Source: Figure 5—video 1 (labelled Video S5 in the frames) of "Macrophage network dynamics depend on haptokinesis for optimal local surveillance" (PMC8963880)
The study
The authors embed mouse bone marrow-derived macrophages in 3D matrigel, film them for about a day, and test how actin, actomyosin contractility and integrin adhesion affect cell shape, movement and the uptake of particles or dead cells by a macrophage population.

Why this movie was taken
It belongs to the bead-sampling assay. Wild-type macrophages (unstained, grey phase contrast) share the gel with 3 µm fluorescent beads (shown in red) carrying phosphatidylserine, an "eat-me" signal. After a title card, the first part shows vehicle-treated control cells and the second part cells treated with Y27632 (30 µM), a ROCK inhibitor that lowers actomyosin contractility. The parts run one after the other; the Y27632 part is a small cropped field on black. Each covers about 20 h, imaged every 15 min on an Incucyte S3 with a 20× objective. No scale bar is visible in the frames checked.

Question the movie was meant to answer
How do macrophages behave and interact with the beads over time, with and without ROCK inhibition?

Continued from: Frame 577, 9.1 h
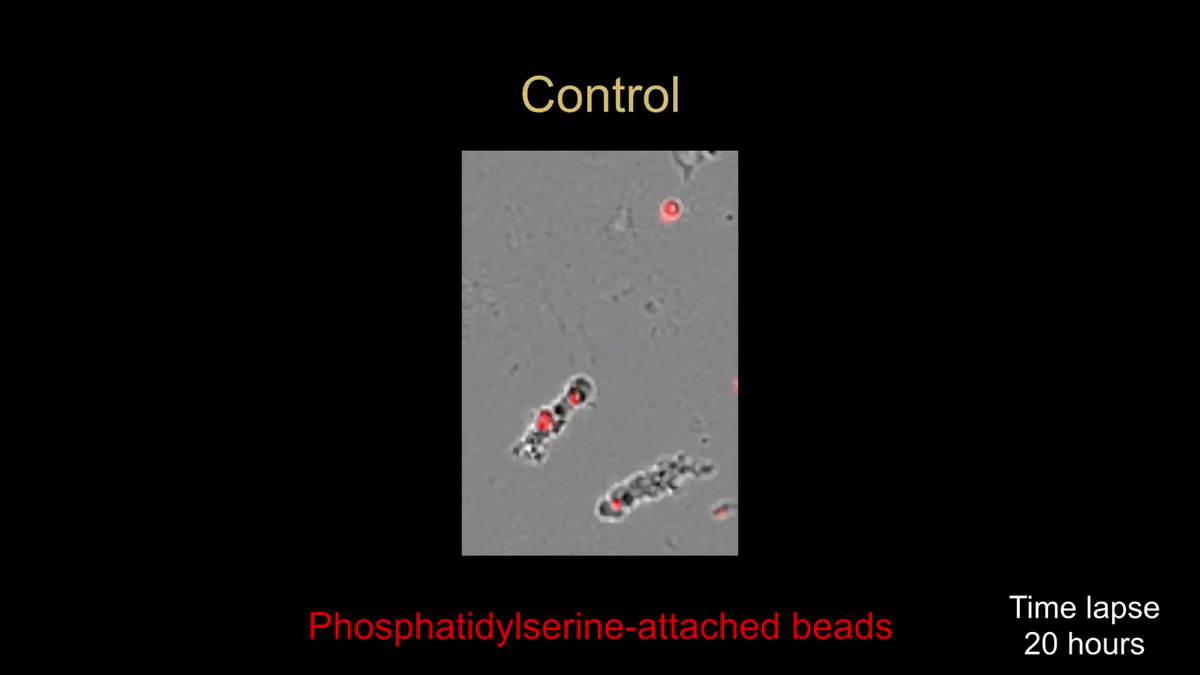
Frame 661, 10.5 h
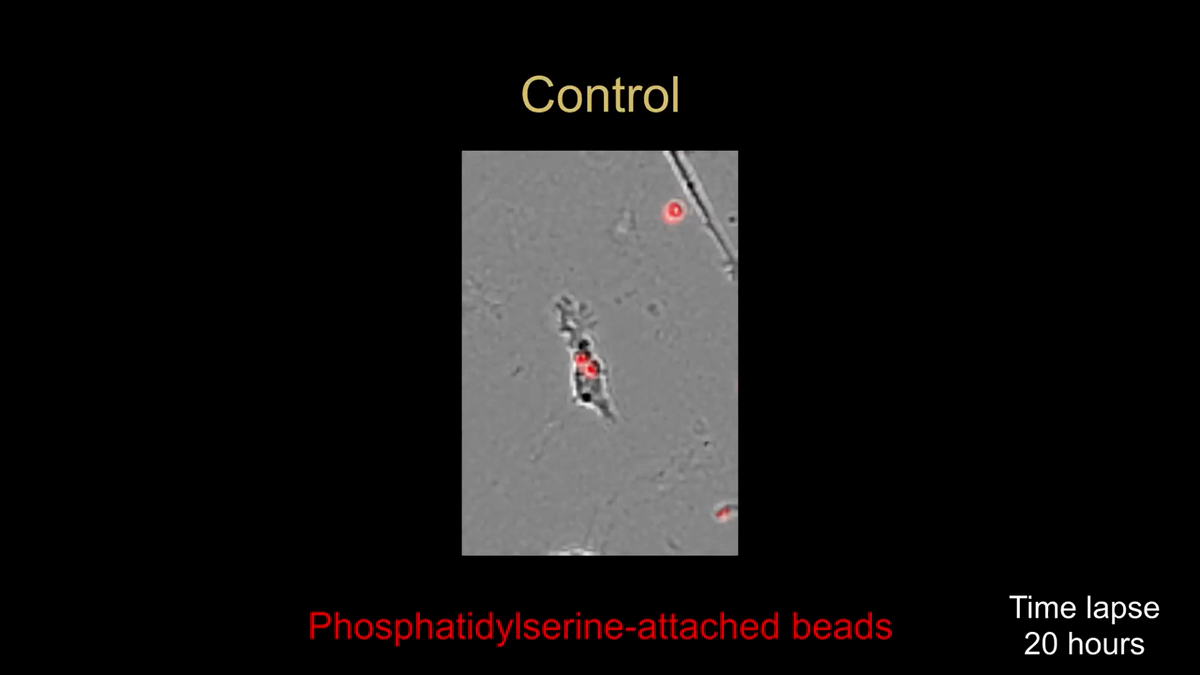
The control macrophages keep their cargo while repeatedly repolarising. In the bead-loaded cell, two bead signals gather in the central body as it changes from a rod to a star with a long process. It withdraws that process, leaving a faint trace that outlasts the recording, probably retraction fibres or disturbed matrix, and then builds a branched front on another side. Beads following the body through these shape changes strengthens the case for internalisation. Only two signals are resolved, so three captures by one cell are not shown; a third bead could overlap them.

The second macrophage reverses: its bead-bearing end sends out a forked process and the cell passes close to the first cell's branched front. It then leaves the field with its bead, leaving a textured trail, and the first cell withdraws the front on that side and builds one at its opposite end. The third replaces its branches with a long, straight process that passes the free bead without capturing it, so closeness alone is not enough. A bead signal shows briefly where its branches enter the field, so it may already carry cargo.

Nothing changes after 9.8 h, probably a held final image rather than a pause in motility.

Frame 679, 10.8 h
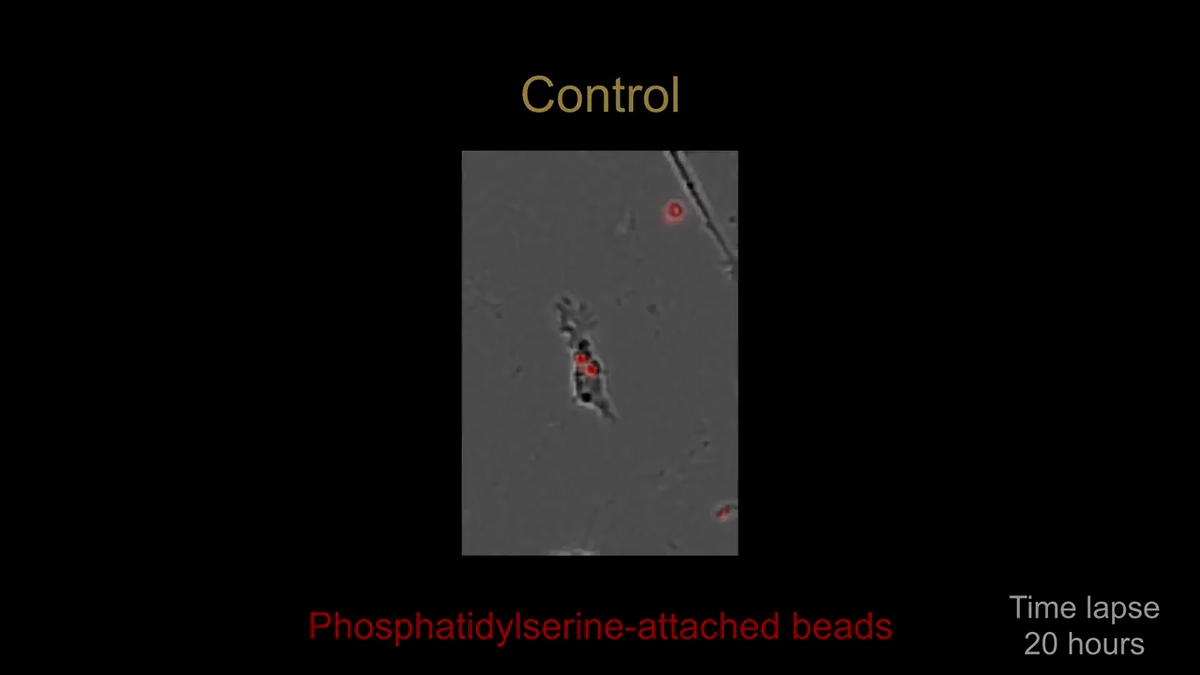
The control macrophages show no new behaviour: every cell and PS bead keeps its place while the held final image fades, so this stillness is not a loss of motility. The control run spans about 20 h, which the frame-derived labels compress into roughly 7.5 h, so the cells moved between two and three times more slowly than those labels imply.

The end state sums up control sampling. The central macrophage keeps two bead signals in its body behind a ruffled, branched end, alongside dark round bodies that may be vacuoles or ingested debris. One free bead remains beside another cell's long process, still uncaptured. A bead-like signal at the field edge belongs to a small elongated object that has stayed in place since the start, so it is probably debris or a dead cell rather than a roaming macrophage; only a rim of the second macrophage is left at the edge it crossed.

Roaming bodies, rather than reach alone, have brought most beads in. If ROCK-driven contractility supports that roaming, Y27632-treated cells should depend more on extended protrusions.

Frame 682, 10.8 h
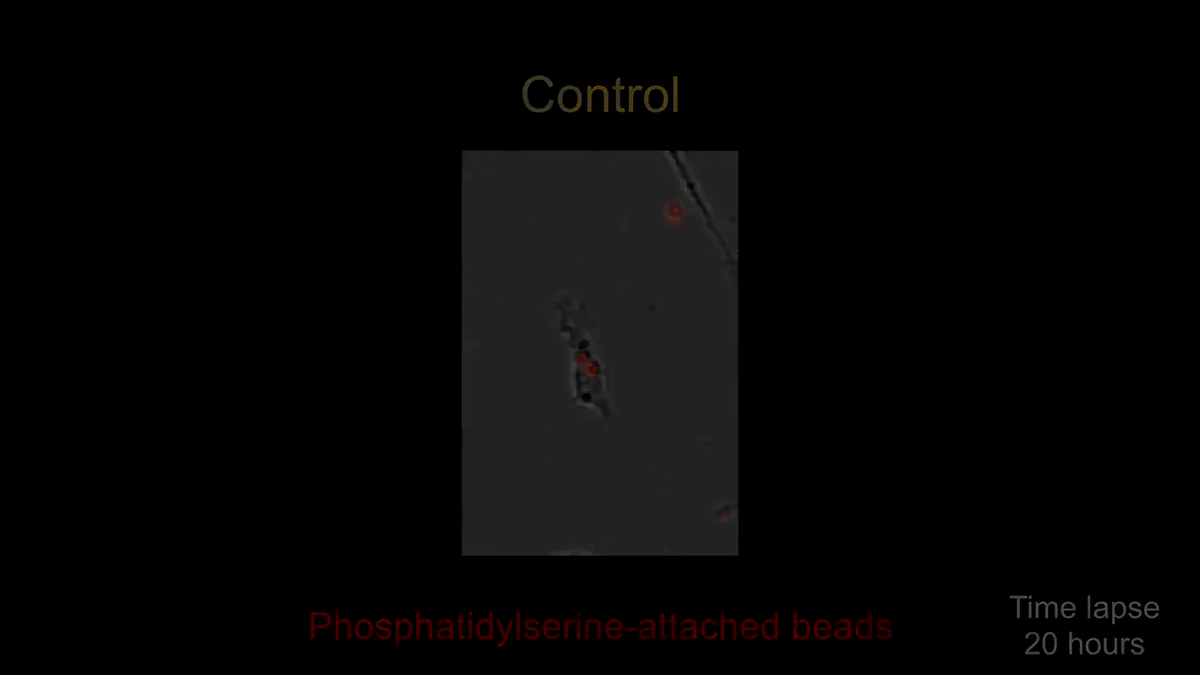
The control macrophages and PS beads do not change: the bead-loaded cell keeps its two bead signals in the central body, and the free bead still sits uncaptured beside the other cell's long process. The bead signals dim together with the cells and the captions as the held image fades out, so the loss of brightness does not report quenching or breakdown of cargo inside phagosomes.

The control therefore ends with sampling incomplete, at least one bead in view still being free after about 20 h. For the Y27632 cells, the useful comparison is how beads reach the cell body. If contractility mainly powers body translocation, captured beads should probably travel inward along extended processes while the cell body stays put, instead of riding across the gel with a roaming cell as they did here.

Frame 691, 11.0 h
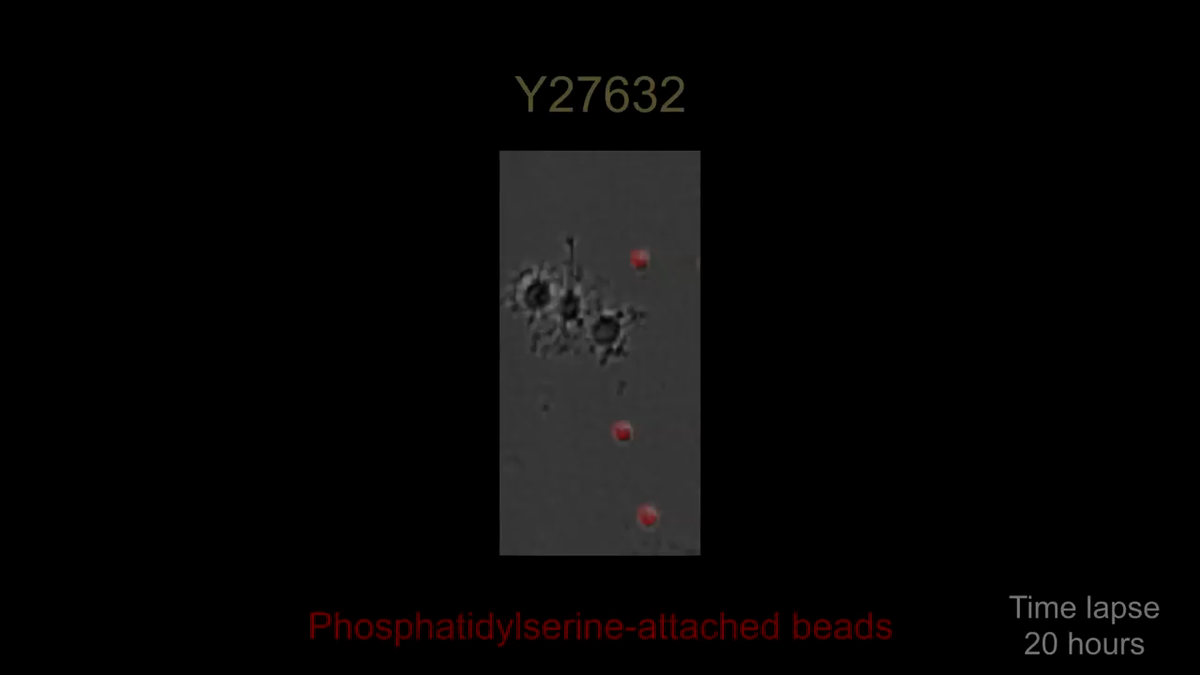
The movie now turns to a different group of macrophages, treated with Y27632. These begin as a cluster of probably three cells with compact, round centres, each fringed with short branched protrusions on most sides. The middle cell also sends out a thin, straight process ending in a small knob. The control macrophage started as a single polarised, elongated cell, so these look less committed to one direction. With ROCK inhibited, weak myosin II tension probably lets Rac- and Arp2/3-driven actin push out at many sites, with little contraction to select a front or pull in a rear. Recent embedding or the crowding of neighbours could also give this shape, and one frame cannot say how long the drug has acted.

Three PS beads lie free: one a little beyond the protrusions of the outermost cell, a second only slightly farther on that cell's other side, and a third much farther off. Part of a fourth shows at the field edge. No bead signal lies over the cell bodies, so later cargo should be easy to recognise. The image is still fading in, so thinner processes may be missed.

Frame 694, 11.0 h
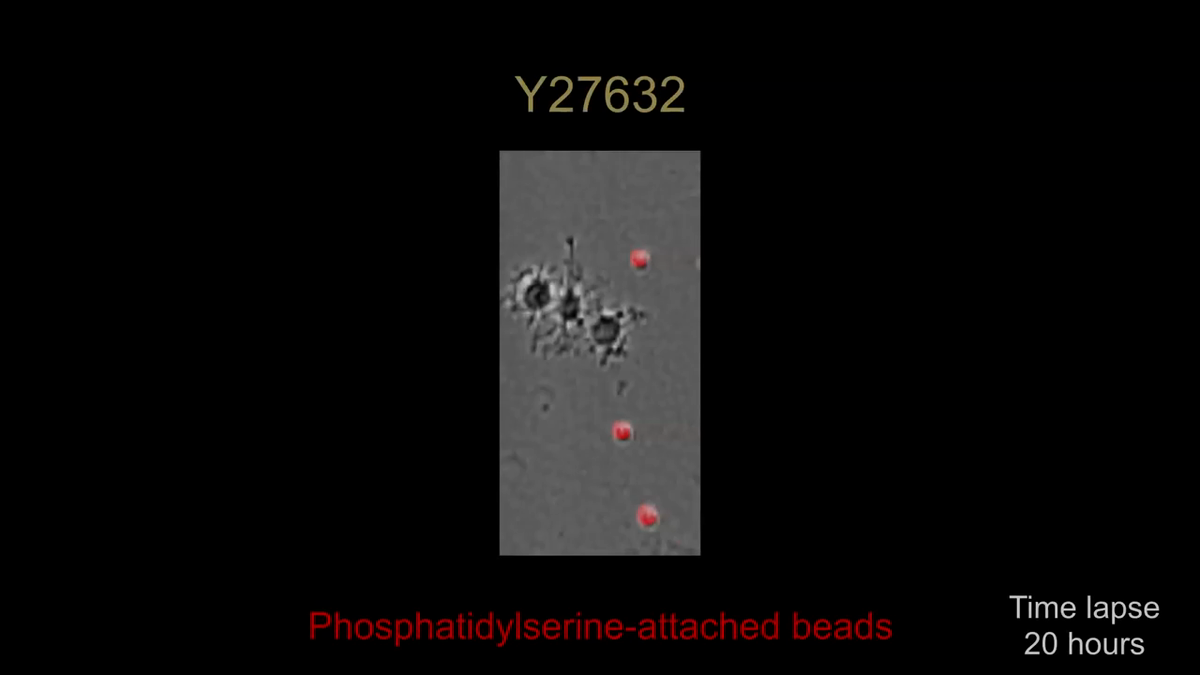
The Y27632-treated macrophages have not changed: each keeps its round centre, its short branches and, in the middle cell, the knobbed process. The image is only brightening from the same opening view, so this stillness does not show that ROCK inhibition has stopped the cells.

The clearer baseline sets the distances to be crossed. The second PS bead is only slightly farther from the outermost cell's branches than the first, three to four bead widths against two to three, while the third is roughly eight away. The knobbed process is itself about three bead widths long, so a process of that size could probably bridge either shorter gap without the body moving. Reaching the third would take much longer extension or translocation.

A small dark object lies between this cell and the second bead with no visible link to the cell; it could be debris or an out-of-plane protrusion tip. No bead shows contact or uptake yet.

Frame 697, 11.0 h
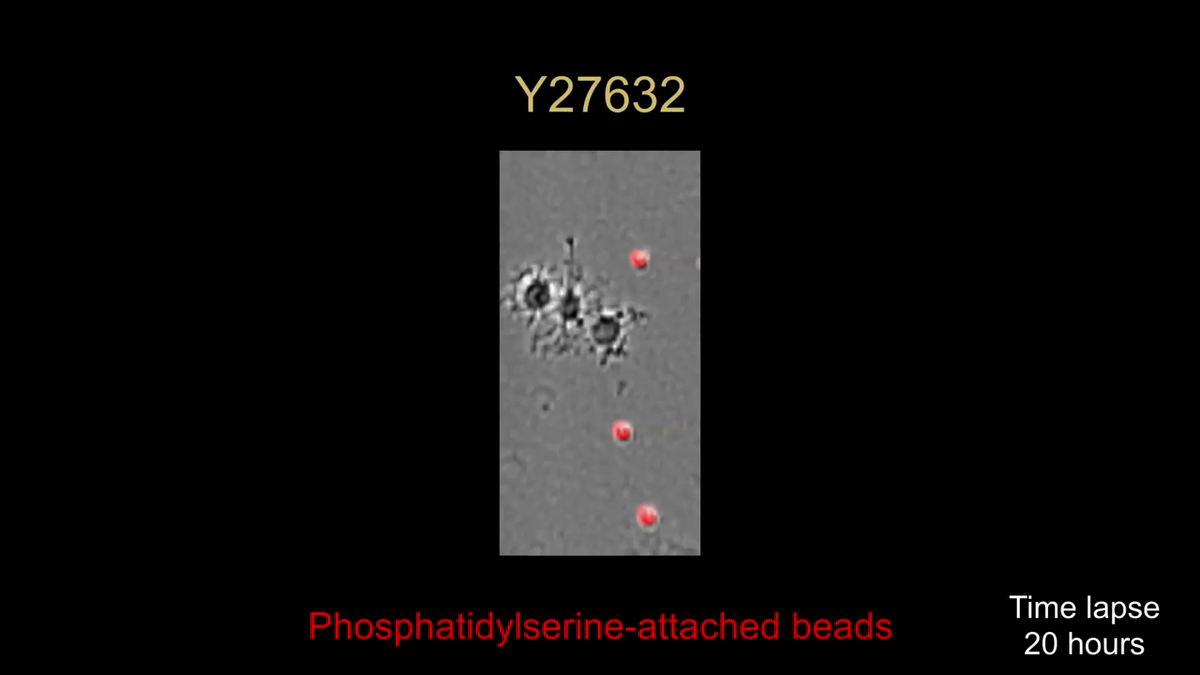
The Y27632-treated macrophages have not visibly changed: the three round centres, their short branches and the knobbed process all match the previous view, and the three PS beads remain free. The image has only brightened to nearly full contrast, so this still says nothing about motility or protrusion speed under ROCK inhibition.

The clearer view does show a mesh of fine branches below and between the cell bodies, where one cell's protrusions cannot be separated from another's. Neighbouring macrophages may therefore be probing the same stretch of gel, although overlap in depth could look the same. The outermost cell has branches on the sides facing both nearer beads, so it is probably best placed to sample them. The test now is whether those branches lengthen to a bead and draw it inward while the round body stays put, or whether the body itself travels.

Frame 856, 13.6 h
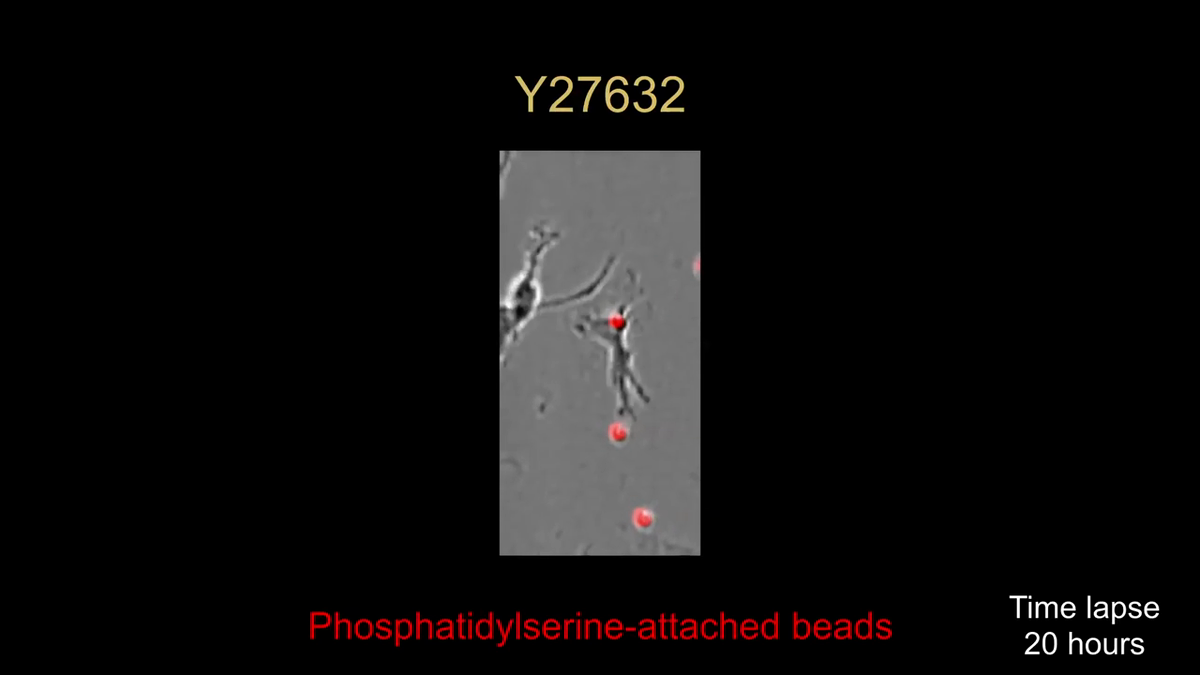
The Y27632-treated macrophages now sample by reach. After the still opening image, a thin process of the outermost cell touches the nearest PS bead within about 45 min of recording, and a process of the middle cell arrives alongside just as the bead starts to move. The bead then travels about three bead widths in roughly 1.25 h onto the rounded body of the outermost cell, which stays put. That directed transport shows capture and favours uptake, though surface binding remains possible. Which of the two processes pulled is not resolved.

ROCK inhibition therefore has not abolished inward pulling; rearward actin flow at the process, perhaps with residual myosin II activity, could draw the bead in. Polarisation is not lost either: the bead-loaded cell spreads branches over the small dark object, which vanishes and was probably picked up. It then abandons its round shape and stretches forked branches almost to the second bead, which has not moved, while its cargo stays behind.

The middle cell meanwhile grew a long, branched process past the capture site, later reduced to a single curved extension as its body shifted toward the field edge. So some bodies do still move.

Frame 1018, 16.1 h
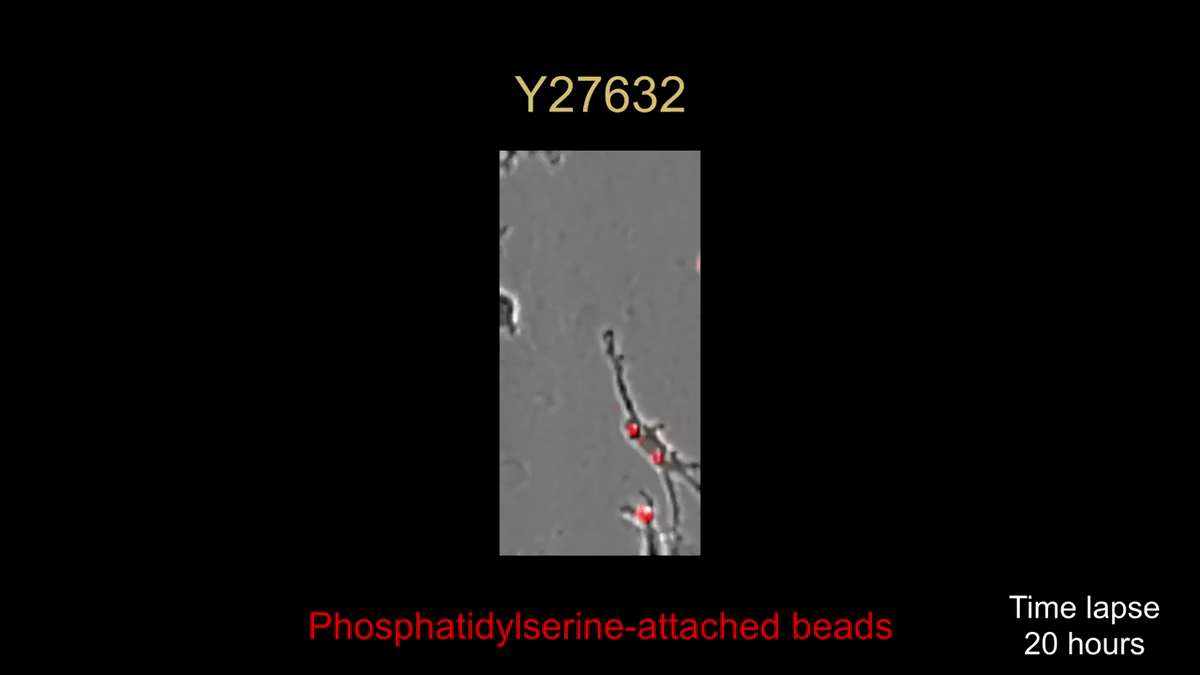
The bead-loaded Y27632 macrophage captures the second PS bead by reaching first and then moving its body up. It withdraws the forked branches that nearly touched the bead and sweeps an arm over another small dark object, which then disappears and was possibly picked up. A new extension finds the bead, which shifts by less than one bead width while the body and first bead advance about four bead widths toward it, most of that within 45 min of recording. Here the body followed its protrusion, unlike in the first capture. Actin growth and adhesion at the front, with residual contractility, could probably drive this.

Both beads then travel together in the central body as it reshapes, favouring uptake. A long process remains behind while new branches form ahead, fitting weak rear retraction. One branch touches the third bead and withdraws without moving it. A neighbour, probably from the original cluster, meets the loaded cell's rear for less than an hour and withdraws, leaving the beads behind.

A process, probably another macrophage's, now cups the third bead beside a branch of the loaded cell. The bead has not moved, so engulfment may be starting.

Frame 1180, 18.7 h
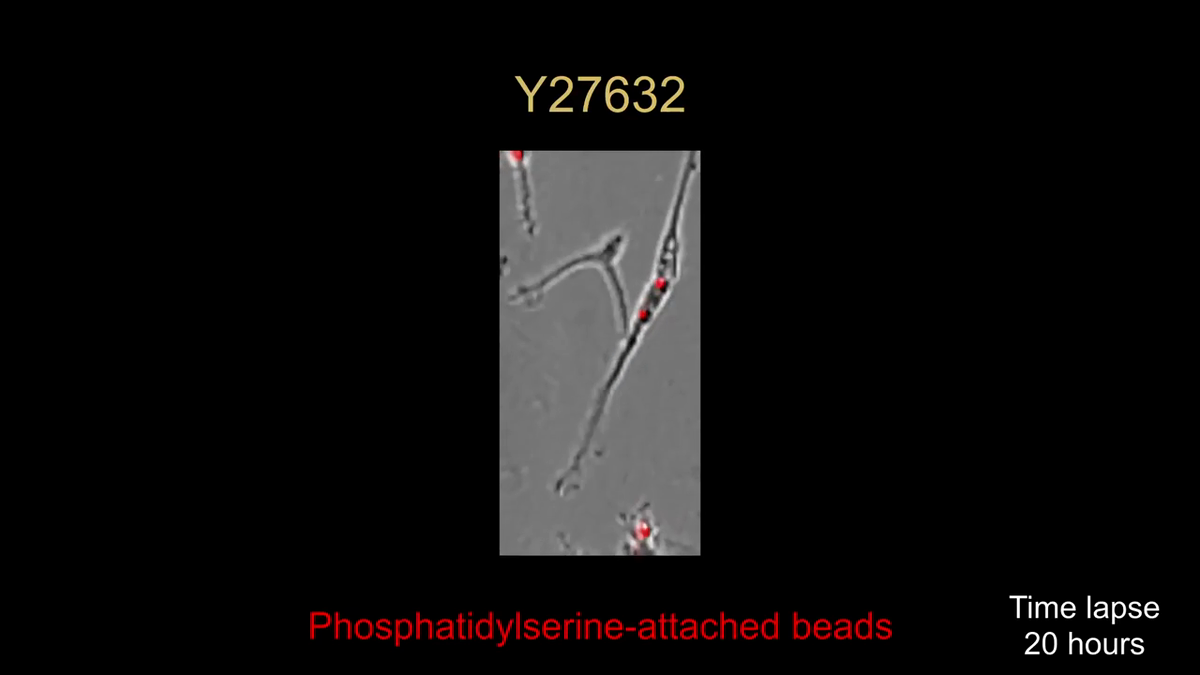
The bead-loaded Y27632 macrophage both roams and reaches: over nearly 7 h of recording its body and two beads end about eight bead widths away by a curved route, while it rebuilds its processes from spindle to star and back to spindle. The beads stay in the body throughout, strengthening the case for internalisation. ROCK inhibition therefore does not stop translocation; actin growth and adhesion, with residual contractility, probably suffice. The long leading process forks and returns to one main branch, so retraction also persists.

A branch reaches a bead at the field edge, whose signal then disappears. Vacuole-like bodies appear in the nearest part of the cell, but no clear third signal joins the other two, so its fate is uncertain. The process that cupped the third bead withdrew without it. A cell at the field edge later grips that bead with a new process, and the bead starts to shift toward it, so another capture by reach may be under way.

Neighbours touch the loaded cell's processes at least three times: a broad, branched end and later a thin process both withdraw, and a small branched cell then comes up alongside. No bead transfer is visible. Another bead-bearing cell enters, so sampling is again shared.

